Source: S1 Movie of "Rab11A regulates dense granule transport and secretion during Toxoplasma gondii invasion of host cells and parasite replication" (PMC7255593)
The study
The authors examine where Rab11A, a protein known to regulate exocytosis in other eukaryotes, is found in this parasite and what it does. They use fixed and live imaging of parasites growing inside human fibroblasts, and of parasites outside cells.

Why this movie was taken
It is part of the basic live description of Rab11A in intracellular parasites. The parasites (RHΔKu80 strain) express wild-type Rab11A fused to mCherry, with a ddFKBP tag that lets the inducer Shield-1 set the protein level, and IMC3-YFP, an Inner Membrane Complex protein that outlines the parasite cortex. No drug treatment is mentioned. Left panel: mCherryRab11A alone, in grey. Right panel: the same field merged, mCherryRab11A in red and IMC3-YFP in green. Spinning-disk confocal with a super-resolution module, 2 frames per second; the printed clock runs from 00:00 to 00:36 (about 36 s). No scale bar is shown.

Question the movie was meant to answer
Where is the Rab11A signal in living intracellular parasites, and how does it behave over time relative to the IMC3 outline?

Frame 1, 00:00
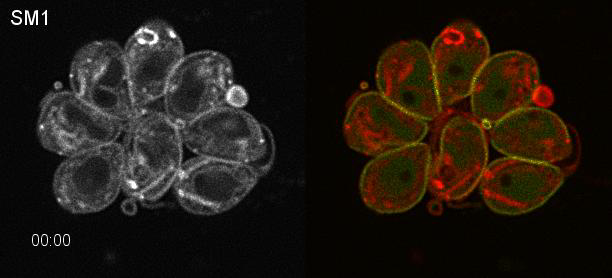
These are Toxoplasma tachyzoites, about eight in this plane, probably one clonal rosette inside a parasitophorous vacuole in a fibroblast. In such rosettes the basal poles usually meet near a central residual body and the apical poles, which house the secretory organelles, face outward. Each parasite is bounded by a plasma membrane over the Inner Membrane Complex (IMC), flattened sacs backed by a filament network that contains IMC3. Cargo made in the ER passes through a single Golgi beside the nucleus, then travels in vesicles to the surface or to the secretory organelles. In other eukaryotes, GTP-loaded Rab11 recruits motors and tethers to such carriers. The movie asks where Rab11A sits here and whether its compartments move.

At the start, IMC3 forms closed cortical outlines with no internal daughter scaffolds; IMC3 is strongly enriched in daughter buds (PMC5646244), so these parasites are probably between divisions. Rab11A occupies several pools: a cortical rim along the IMC3 outline, cytoplasmic haze, small puncta, elongated structures, and a very bright ring toward the outer end of one parasite. It is low in the large central areas, probably nuclei, since most hold one round, nucleolus-like spot that excludes the diffuse IMC3 signal. Rab11A-positive round bodies and a thin curved profile also lie outside the IMC3 outlines, perhaps parasite-derived membrane in the vacuole. Where the central and two right-hand parasites meet, a tiny ring carries both Rab11A and strong IMC3, possibly the tapered basal tip of a parasite lying out of plane. A single frame cannot show which pools are mobile.

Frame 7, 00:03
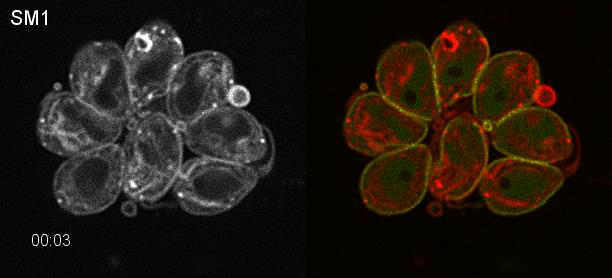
Rab11A in these parasites sits on at least two kinds of membrane: a steady cortical rim and internal compartments that change shape within about half a second. In the parasite with the bright ring, that compartment widens into two joined loops, narrows to a bar, then becomes a small, thick-walled ring, while several separate puncta appear in the outer cytoplasm and along the cortex. More puncta line its inward end, facing the rosette centre. IMC3 outlines barely move, so these changes are not the parasites shifting.

The ring lies outward of the nucleus, where Golgi and endosome-like membranes usually sit, so it may be a sorting compartment pulled by motors and shedding carriers. In other work, Toxoplasma vesicles depend on actin and myosin F for such movement. No clear budding is visible, though, and a tilting compartment or puncta entering the optical section could look similar. Elsewhere, the long structure beside one nucleus largely persists, so mobility differs between pools.

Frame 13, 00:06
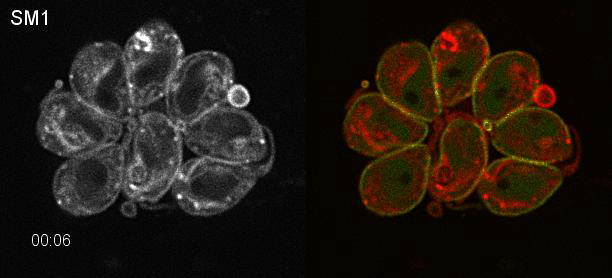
Rab11A carriers now separate into mobile and held populations. In the parasite with the bright compartment, puncta in the outer cytoplasm and at the inward end change position from one half-second to the next. On the cortex of the right-hand, lower-right and lower-left parasites, a bright punctum stays at one spot for all three seconds, and in the upper-left and upper-right parasites two held puncta flank the outer, probably apical, end. The held ones may be carriers tethered at fixed gates in the IMC. In other work, Rab11A partly overlaps the apical annuli, fixed exocytic sites at the base of the apical cap, and builds up there when the fusion SNAREs are removed (PMC10079086, PMC10857790). No annulus marker is present here, and no punctum is seen to fuse. Mobile puncta could be motor-driven, but their paths are too short to exclude diffusion or passage through the focal plane.

The bright compartment stays anchored, opening and closing from a ring to a curled, broken loop, so it remodels without leaving its site. A fainter ring becomes clear beside the bright spot in the central parasite, so such compartments are not unique to one cell. The long structure beside the lower-right nucleus becomes less continuous, so it is less stable than I suggested.

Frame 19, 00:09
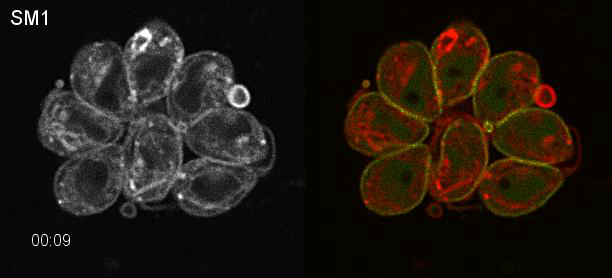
Rab11A compartments now adopt elongated forms as well as rings and puncta. In the parasite with the bright ring, a thin strand briefly spans the outer cytoplasm between the ring and the opposite cortex. Half a second later a short, lumpy segment lies there, separate from the ring, and it persists to 00:09. A tubule drawn out and then cut would look like this, but puncta aligning and clustering, or a tubule tilting through the optical section, would too. The ring itself lengthens but stays in place.

Along one side of the same parasite, a bright punctum sits at one cortical spot to about 00:08 while a second brightens at another spot nearer the rosette centre; both are present together for about a second. The signal therefore passes from one site to the next without a visible carrier moving between them, as carriers docking at successive sites would look. On the opposite side, a punctum brightens and vanishes within about two seconds, through either fusion or loss of focus. The cortical puncta in the right-hand and lower-left parasites remain held. On the lower-left parasite's inward cortex, two puncta flash around 00:07 and are gone within a second. The central parasite's ring loses definition while the long Rab11A-positive profile near its outer cortex, present at the start, sharpens again; no conversion between them is visible.

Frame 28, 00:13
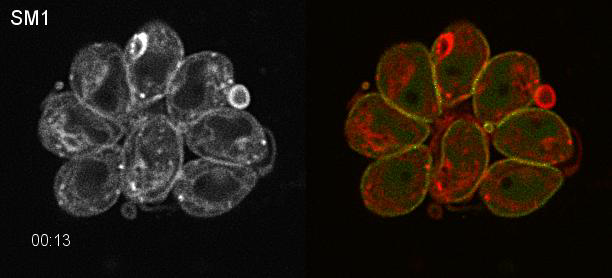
Rab11A carriers now build up at the inward, probably basal, end of the ring-bearing parasite and on one neighbour's inward cortex, so this traffic is not confined to the outer, secretory ends. In the ring-bearing parasite, puncta brighten along one cortical side, one appearing nearer the rosette centre. Another, at the outer shoulder of that side, keeps its place through the interval, so this parasite also has a held carrier. As the side puncta dim, several small ones show at the basal end, then one bright punctum that stays put to 00:13. Carriers running basally along the cortex would fit, but I cannot link one punctum through the whole path, and clustering or focal changes could contribute. The lower-left parasite gains a bright punctum on its inward-facing cortex from about 00:11 that also holds its place.

The separate segment beside the ring shortens into a round punctum and then disappears, as a severed tubule might, though it could have rotated or left focus. The ring stays anchored. The held puncta in the right-hand and lower-right parasites persist. The lower-left one dims to about two-thirds but keeps its site, which suggests partial loss of Rab11A or a slight focal change rather than undocking. The central parasite's long profile fades by 00:13, leaving short pieces.

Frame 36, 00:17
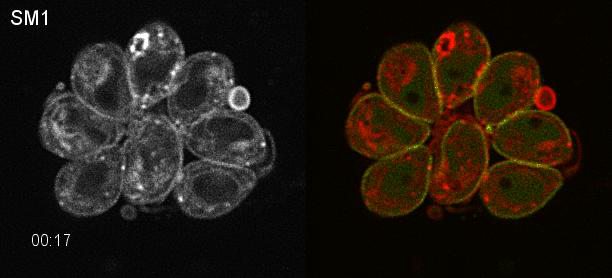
Rab11A carriers concentrate further at the basal end of the ring-bearing parasite, now as a changing group rather than one held punctum. The punctum from 00:13 dims at 00:14, brightens again at the same spot, and is joined by others that spread across the basal cortex by 00:16 and reach its tip by 00:17, so carriers probably arrive, leave and cluster around a preferred site. One near the basal corner seems to shift outward along the side cortex, where further bright puncta appear at 00:17. That hints at traffic away from the basal pole too, which weakens my simple basal-run reading, though identities and focus remain uncertain.

The ring stays anchored but turns angular and lumpy, with bright pieces beside its inward edge. They could be buds or parts of one folded compartment; no release is visible.

The tiny IMC3-rich ring between the central and right-hand parasites closes to a dot around 00:15 and loses its Rab11A outline. Constriction is possible, but if it is the tapered tip of an out-of-plane parasite, a slow shift of the optical section would do the same.

On the lower-left parasite's inward cortex, the held punctum stretches along the membrane and then shrinks without leaving, perhaps two carriers side by side or a tilting tubule. Two puncta near the central parasite's inward end last only about a second, while held puncta in the two right-hand parasites persist.

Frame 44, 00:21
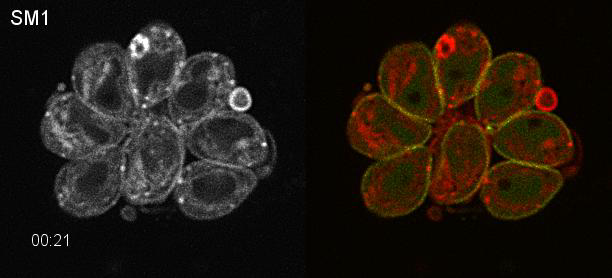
Rab11A carriers in the ring-bearing parasite keep two basal sites occupied while elongated forms appear along its side and in its outer cytoplasm. The separate puncta on the side cortex become a continuous streak at 00:18, lying lengthwise along the IMC3 outline, then break into spots again by 00:19. Tubular carriers running beside the IMC, or puncta packed end to end, would both look like this. At the basal end, one punctum at the tip and one just outward of it dim and brighten in turn at unchanged positions: only one shows at about 00:20, only the other half a second later, and both at 00:21. Repeated arrival at fixed docking sites would fit, as would carriers bobbing through the optical section. Meanwhile, short bars and a tiny loop appear farther outward. Outward transport could link these changes, but no carrier can be followed between the poles.

The anchored ring becomes rounder without visibly shedding anything. In the upper-left parasite, the curved profile beside the nucleus lengthens into straighter strands over about two seconds, so its internal compartment also remodels. The lower-left parasite's inward cortical punctum flickers but keeps its site, consistent with tethering.

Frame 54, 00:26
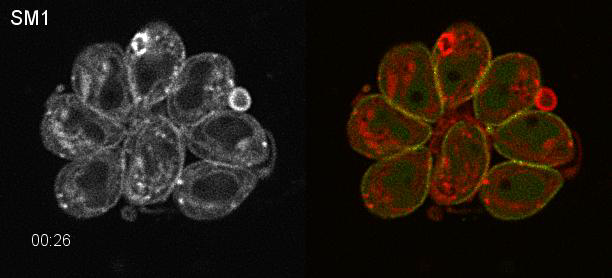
Rab11A's anchored compartment in the ring-bearing parasite stretches and recoils. From 00:22 to 00:25 the ring draws out into a narrow, double-walled loop reaching inward beside the nucleus, then is compact and round again by 00:26, the return taking only about half a second. Pulling by motors on a tethered membrane would fit, as would a flattened sac tilting; no carrier visibly leaves it. The basal tip of the same parasite is nearly empty of bright puncta from about 00:22 to 00:24, while others keep changing along its side and basal cortex. A punctum brightens near the tip at 00:25 and fades again at 00:26, so occupation of the basal end is intermittent.

The lower-left parasite's inward cortical punctum, held since about 00:11, drops to less than half its brightness within half a second at 00:26, leaving two weak spots. Fusion, partial release or loss of focus could explain this, and no spreading or departing signal is seen. A small focal shift is possible because the ring changed at nearly the same time, although held puncta in both right-hand parasites persist. A small ring now shows at the central parasite's outer end, and small puncta cluster in the upper-right parasite's outer cytoplasm.

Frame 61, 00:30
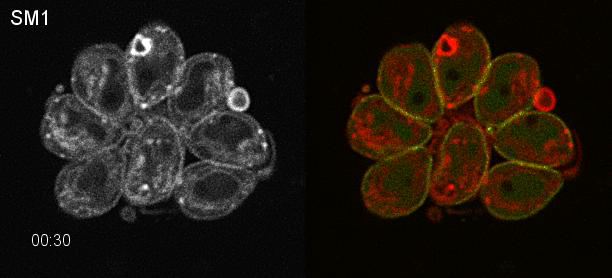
Rab11A carriers in the ring-bearing parasite now collect at both ends of its cortex. Scattered puncta in the outer cytoplasm give way, from about 00:27, to bright puncta and then a short bar lying against the outer, probably apical, cortex. At the basal tip, two puncta appear at 00:27 and become one bright punctum by 00:29, which stays to 00:30 at the same spot that was occupied at 00:18–00:21, so the tip may hold a preferred docking site. The basal pair may have fused with each other, but one could simply have left focus. The anchored ring opens into a C and recloses, thick-walled, without visible release.

In the right-hand parasite, a second punctum joins the held one on the outer cortex at 00:29, suggesting a local docking zone. The lower-left parasite's outer puncta dim into the surrounding haze. On its inward cortex, the site that dimmed at 00:26 brightens again at 00:27–00:28 and then fades, so such sites may be reused. A small Rab11A-positive loop shows at the rosette centre at 00:30, similar to one near there at about 00:04–00:07, perhaps membrane of the residual body.

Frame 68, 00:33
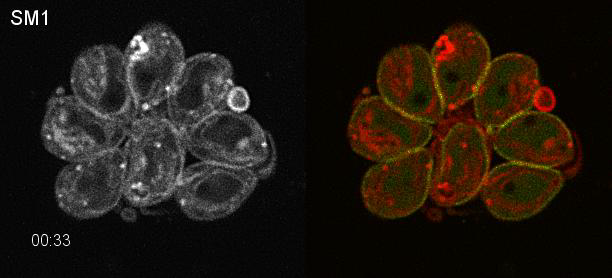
Rab11A's anchored compartment in the ring-bearing parasite folds up instead of simply opening and closing. The ring lengthens by 00:31, collapses into a lumpy mass by 00:32, then partly reopens by 00:33 as a crooked loop with an arm reaching inward. Tension from motors on a flexible, tethered membrane could do this, or a convoluted tubule turning through the focal plane; again no carrier is seen to detach. The central parasite's outer compartment also goes from a bright spot to a small, uneven loop, so remodelling is shared.

In the ring-bearing parasite the outer bar gives way to scattered puncta, so that apical accumulation was brief. At its basal tip, several puncta reduce to one that persists, much as before, perhaps by fusion, departure or loss of focus.

The lower-left parasite regains puncta on its inward cortex from 00:32, supporting site reuse, and others in its cytoplasm by 00:33. The right-hand parasite's extra cortical punctum comes and goes beside the held one, as expected if tethering times differ.

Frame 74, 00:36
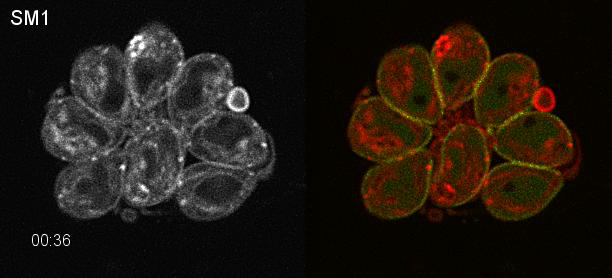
Rab11A carriers clear from the basal end of the ring-bearing parasite while others settle on neighbouring cortex. Its bright basal punctum, at that spot for about seven seconds, fades over roughly two seconds, and the one on its side cortex is also gone by about 00:36, leaving only faint spots. A gradual decline fits membrane spreading or slow loss of focus better than an abrupt departure, but does not settle it. From about 00:34, puncta appear on the central parasite's side cortex, and one holds there to 00:36. The lower-left parasite's inward site dims, then brightens again by 00:35. A second punctum also returns beside the right-hand parasite's docked one at about 00:35, near where one showed at 00:29, further supporting repeated use of cortical sites.

The anchored compartment rounds up from its crooked loop, then resolves into a cluster of bright lumps at 00:36. Fragmentation or a folded tubule could look like this; no carrier visibly leaves. The central parasite's outer loop similarly becomes a short bar.

Throughout, the IMC3 outlines move only by a slow common drift, about a tenth of a parasite length. The lower-left parasite's Rab11A-poor nuclear area has shrunk by roughly a quarter and lost its nucleolus-like spot, so the section through some parasites has probably shifted. That cannot explain half-second changes beside puncta that stay put. Over 36 seconds, Rab11A therefore combines a steady cortical rim with remodelling internal membranes and puncta that come and go at both poles, consistent with transport and docking, although exocytosis itself is not shown.

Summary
Rab11A in these tachyzoites marks a steady cortical rim, internal membranes that remodel within seconds, and puncta that are probably transport carriers. The IMC3 outlines show only a slow common drift, so these changes are not parasite movement. In one parasite, a bright compartment stays outward of the nucleus but changes from a ring (00:00) to a longer loop with a separate segment nearby (00:09), an angular ring (00:17), a narrow loop that recoils within about half a second (00:25–00:26), a thick-walled ring (00:30) and a cluster of lumps (00:36). Puncta gather at its basal end around 00:13–00:21, leave the tip nearly empty at 00:22–00:24, return around 00:27–00:33 and clear by 00:36. Other puncta are held: in the right-hand, lower-right, upper-left and upper-right parasites, cortical puncta keep their sites throughout, several beside the outer end. In other eukaryotes, Rab11 links carriers to motors and tethers, which would explain both the moving and held populations. No budding, fusion or cargo release is resolved. Slow focal change probably accounts for some gradual appearances, such as the fading long structure beside the lower-right nucleus.

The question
The movie answers this partly. It clearly places Rab11A along the IMC3 outline, in cytoplasmic puncta and in ring-like or elongated compartments (00:00, 00:09), and shows that the internal pools change while the IMC3 outline keeps its shape (00:09–00:36). Puncta appear near both poles: basally at 00:17 and 00:30, and at the outer, probably apical, cortex from 00:27. Directed transport between the poles is only suggested, because no carrier can be followed between them in one optical plane. The rim cannot be assigned to plasma membrane or IMC, the compartments lack organelle markers, and without cargo the movie does not test exocytosis.

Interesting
1. Cortical sites seem to be permanent or reused. Several outer puncta never move. The lower-left parasite's inward site is lit from 00:11, dims at 00:26, brightens at 00:27, is dark just after 00:30 and lights again at 00:32 and 00:35; the ring-bearing parasite's basal tip relights at one spot too. The outer sites could be apical annuli, where Rab11A is known to gather (PMC10079086) and dense granules are secreted (PMC10857790), but basal sites could not. High confidence in the held sites, moderate in recurrence, low in identity. Fast volumetric imaging with an annulus marker and a pH-sensitive cargo would test it.

2. The anchored compartment is much brighter in one parasite than in its neighbours. It could be an endosome-like sorting station, or a product of Rab11A overexpression: Shield-1-stabilised Rab11A partly overlaps an endosome-associated marker (PMC2622761). Confidence in the remodelling is high, in its identity low. Golgi and endosome-like markers, endogenously tagged Rab11A, and disruption of actin or myosin F would help.

3. Rab11A-positive bodies, mostly IMC3-poor, lie outside the parasites, and a Rab11A network becomes clearer at the rosette centre by 00:30–00:36. These may be shed or residual-body membranes; moderate confidence in their location, low in any increase. A nearby IMC3-rich ring closes to a dot at about 00:15, which suggests the section shifted. Volumetric imaging, correlative electron microscopy and photobleaching could test their identity and exchange with parasites.

